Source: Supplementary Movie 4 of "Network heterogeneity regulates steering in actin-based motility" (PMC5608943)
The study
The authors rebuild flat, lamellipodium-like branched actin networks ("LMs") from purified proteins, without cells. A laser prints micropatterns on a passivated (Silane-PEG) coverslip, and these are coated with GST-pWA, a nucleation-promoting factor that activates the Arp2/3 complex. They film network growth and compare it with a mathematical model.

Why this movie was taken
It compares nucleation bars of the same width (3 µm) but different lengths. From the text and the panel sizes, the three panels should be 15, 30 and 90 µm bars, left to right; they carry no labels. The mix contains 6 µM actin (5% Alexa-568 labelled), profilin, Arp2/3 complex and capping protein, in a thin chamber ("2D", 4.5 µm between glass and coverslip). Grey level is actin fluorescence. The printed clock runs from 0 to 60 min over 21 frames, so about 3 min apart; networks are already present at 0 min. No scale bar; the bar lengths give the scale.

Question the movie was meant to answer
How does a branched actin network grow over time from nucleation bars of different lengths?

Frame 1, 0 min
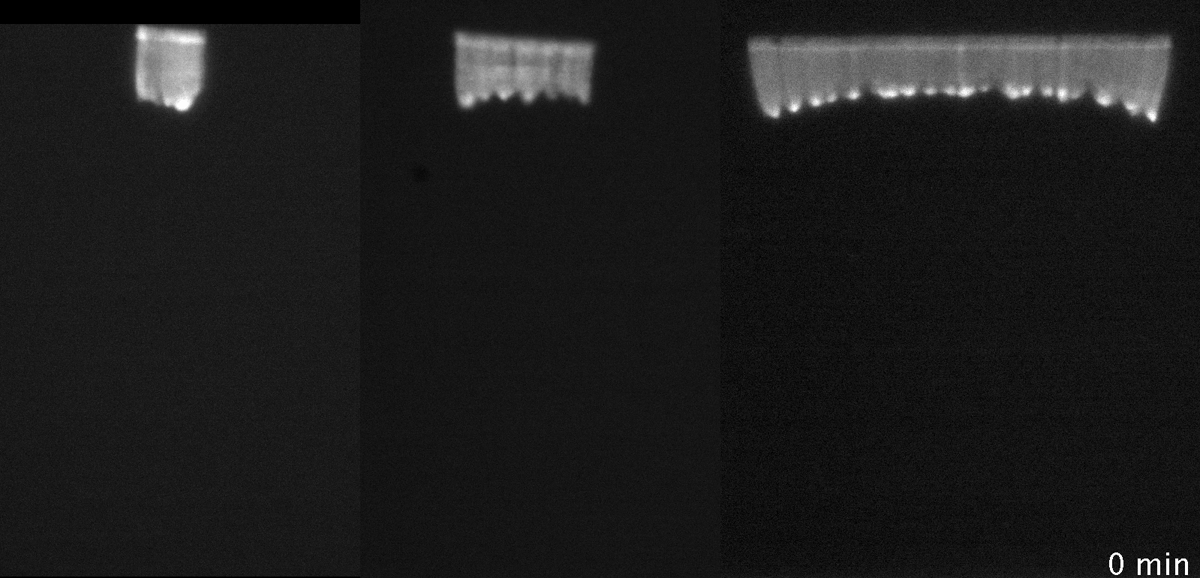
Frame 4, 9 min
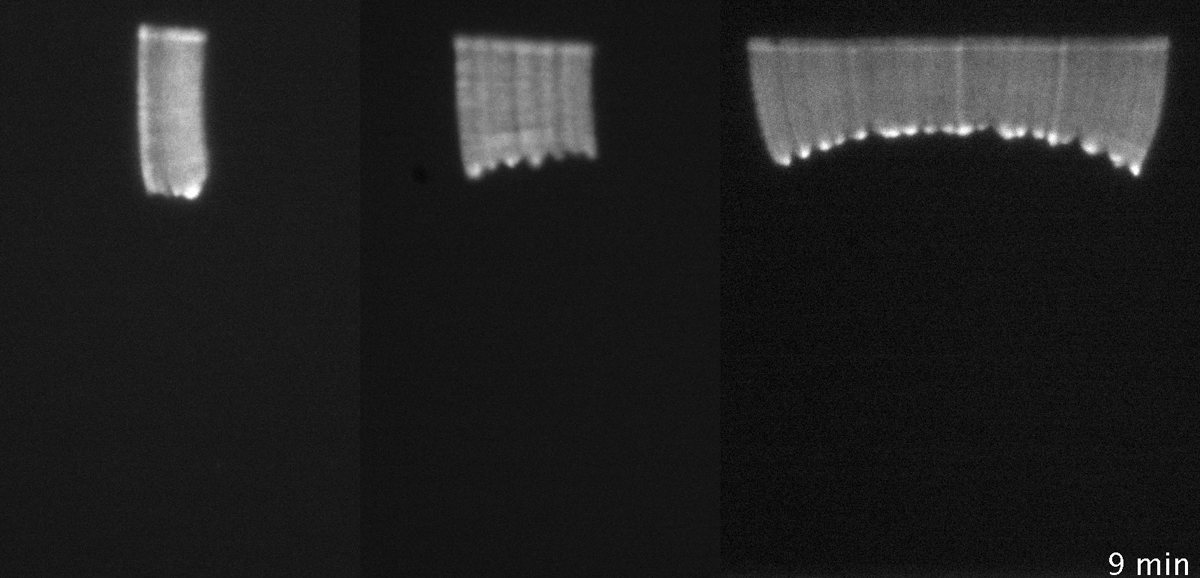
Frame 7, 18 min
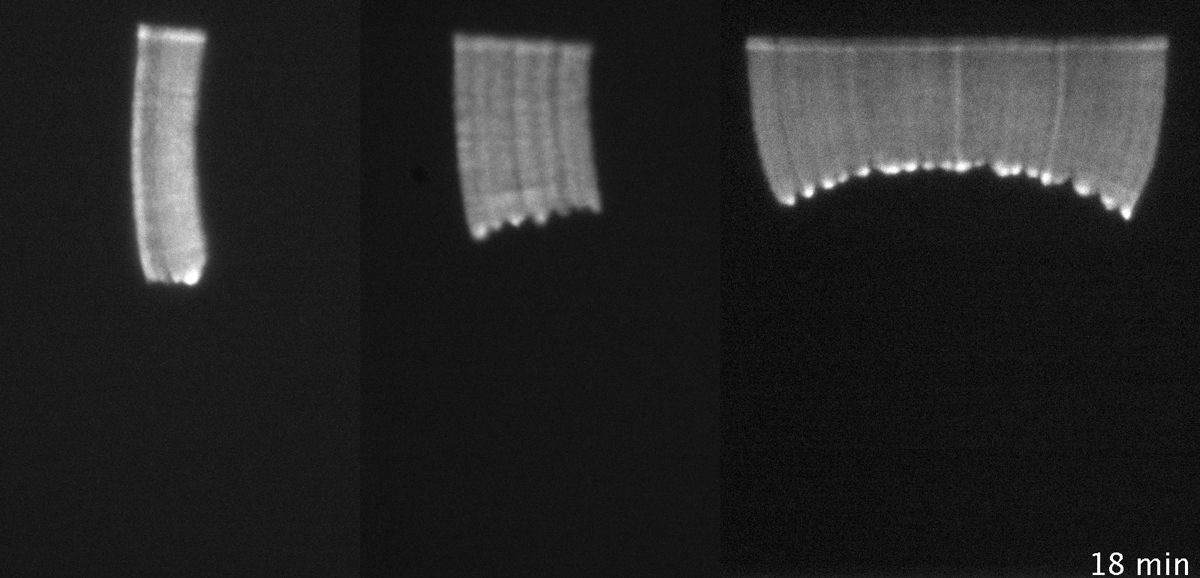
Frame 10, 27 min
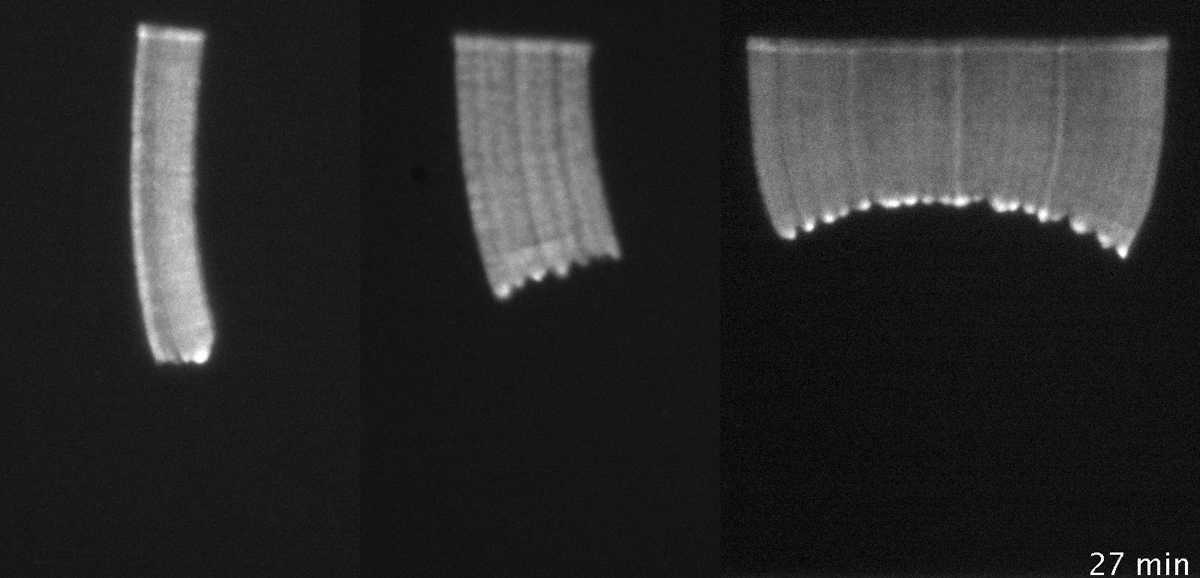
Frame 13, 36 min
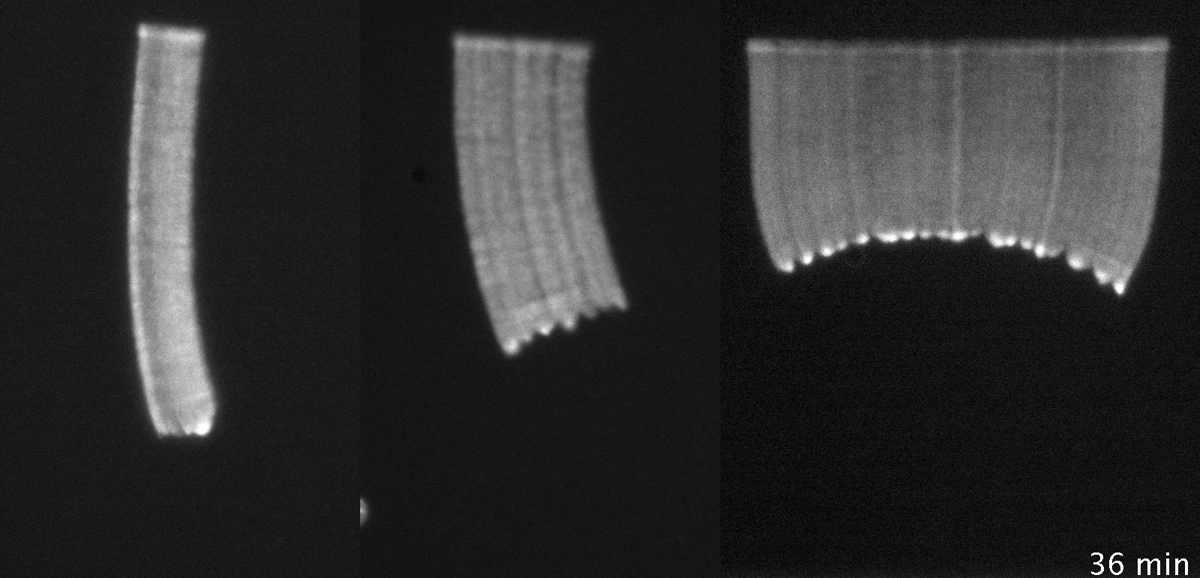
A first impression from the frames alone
The oldest edge contracts sideways, packing its knobs closer together. The knobs act as material markers. The distance between two recognisable knobs on either side of the centre shrinks by roughly 13% over the movie by eye, mostly in the first 18 min. The streak at three quarters of the bar also leans inward toward the far edge. So narrowing is spread through the old mesh and is not only inward curling of the ends. Inference: faster-growing ends bend the connected sheet and compress the outer edge laterally, or the mesh relaxes stored stress. This matters because lateral compaction would raise the brightness of old mesh, so part of the old-versus-new contrast that the notes read as sparser assembly could be mechanical. The edge keeps its arch without visible tearing or buckling.

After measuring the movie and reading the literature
Oldest edge of one actin sheet shortens sideways
In the one wide actin sheet filmed, the first-made edge shortened sideways by about 9% (up to about 19% in one inner stretch) in roughly half an hour, possibly because its ends grew faster than its middle and bent the sheet in on itself, a cause not tested by experiment.

What is seen, in one wide network of one: the oldest edge of the 90 µm actin sheet becomes shorter. Seventeen bright knobs on it can be followed through every frame. The path along them falls from 388 to 358 px in the first 18 min and to about 353 px by 33 min, a loss of 9%, then stays nearly constant. The bar keeps its width, so this is not a change of scale. The shortening lies inside the sheet: the inner left stretch loses 19%, the middle 10%, the left end nothing and the right end about 3%. It is patchy: 5 of 16 gaps between knobs take most of it.

What is not tested is the cause. There is no cut, no direct stress measurement and no second wide sheet in the paper's movies. The only test I could run is a simulation, and it fails on size. An elastic sheet built layer by layer with the measured growth gives the right places and timing, but only about 40% of the shortening, and its edge springs back while the real one hardly does. Its growth input also comes from the same knobs.

Even so, unequal growth is the best reading. Early on, the bar's ends push out mesh faster than its centre (18.5 against 13.4 px per frame), and the rates meet by about 36 min, when shortening has stopped. The paper computes more free actin at the ends of a long bar and shows that a network bends toward its slower side. Here both halves would bend inward, but they are joined, so the far edge would be pressed together. Equal growth gives no shortening in the simulation.

Simple shrinkage of ageing mesh fits less well. Four of four narrow networks, one on a 30 µm bar and three on 15 µm bars, keep the length of their old edge, and younger mesh in the wide sheet narrows by no more than 4%. Shrinkage peculiar to the first-made mesh of a wide sheet is not excluded.

The first reader's brightness argument fails: old mesh brightens by 12-14% whether or not it was squeezed.

In the text, figures and supplement I read, the authors report growth rates, depletion and steering but not this shortening. Their 2019 eLife paper, PMC6417862, uses the same bars and models joined networks of unequal speed as elastic beams. The principle is known; what is left as new is the measured shortening in a uniform wide sheet.

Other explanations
1. Shrinkage of ageing mesh (syneresis, relaxation of stored stress): about 20%, as sole cause or large contributor. For: could supply the missing size and the lack of spring-back; shrinkage special to the first-made mesh of wide sheets is not excluded. Against uniform shrinkage: 4 of 4 narrow old edges keep their length; young mesh narrows 4% or less; a simulated 10% natural narrowing shortens the ends as much as the middle and narrows young rows to 383-404 px, unlike the data. The narrow networks grew faster and are not a perfect match for age or density.
2. Closing of soft notches between knobs: probably how much of the strain is taken up, not a separate driver. For: 5 of 16 segments take most of it. Against as driver: end segments do not close.
3. Zoom, drift or tracking error: under 3% (bar width and 30 µm edge constant, correlation at least 0.98).
4. Tilt or curling of the ends alone: rejected; arc length falls 8-9%, mostly inside.
5. Loss of mesh by depolymerisation: about 3%; no cofilin in the mix and old mesh does not dim.

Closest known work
PMC6417862 (eLife 2019; opened by passages). Same assay and same 15, 30, 90 µm bars (its Fig. 2C, video 1). It says networks are likely elastic or viscoelastic and models two attached elastic beams growing at different speeds, giving a bent shape. Same: unequal growth plus attachment gives elastic deformation. Left as new: the measured shortening of the old edge in a uniform wide sheet, its place (inside, not ends) and its timing. Its videos and full Appendix were not examined and could show the same thing.
PMC5608943 (source, opened): steering of heterogeneous networks and computed depletion along the bar; no strain.
PMC8553091, PMC7588425, PMC9033267: search openings only, not opened; lamellipodial mechanics in other settings.

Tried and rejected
- Brightness corollary: compaction as a cause of the old/new contrast. Brightness rises as much at uncontracted ends as in the middle, and 10-15% cannot make the roughly 1.8-fold contrast in the middle. Knobs saturate and were not used for intensity.
- First 30 µm tracking failed (correlation 0.29-0.77). Retracking held for the early frames (end-knob chord 1.000-1.010 to frame 10) and then failed, with false values of 0.75-0.84 from frame 17 as points left the knobs; corner measurement replaced it.
- Uniform natural narrowing as sole cause: simulated, wrong pattern.
- Larger growth contrast or a sheet stiffer along growth: closer, gap in size remains. Doubling the contrast brings the chord to 0.904 but overshoots the sag (52 v 43 px).
- No second 90 µm network exists in the files; a replicate could not be run.

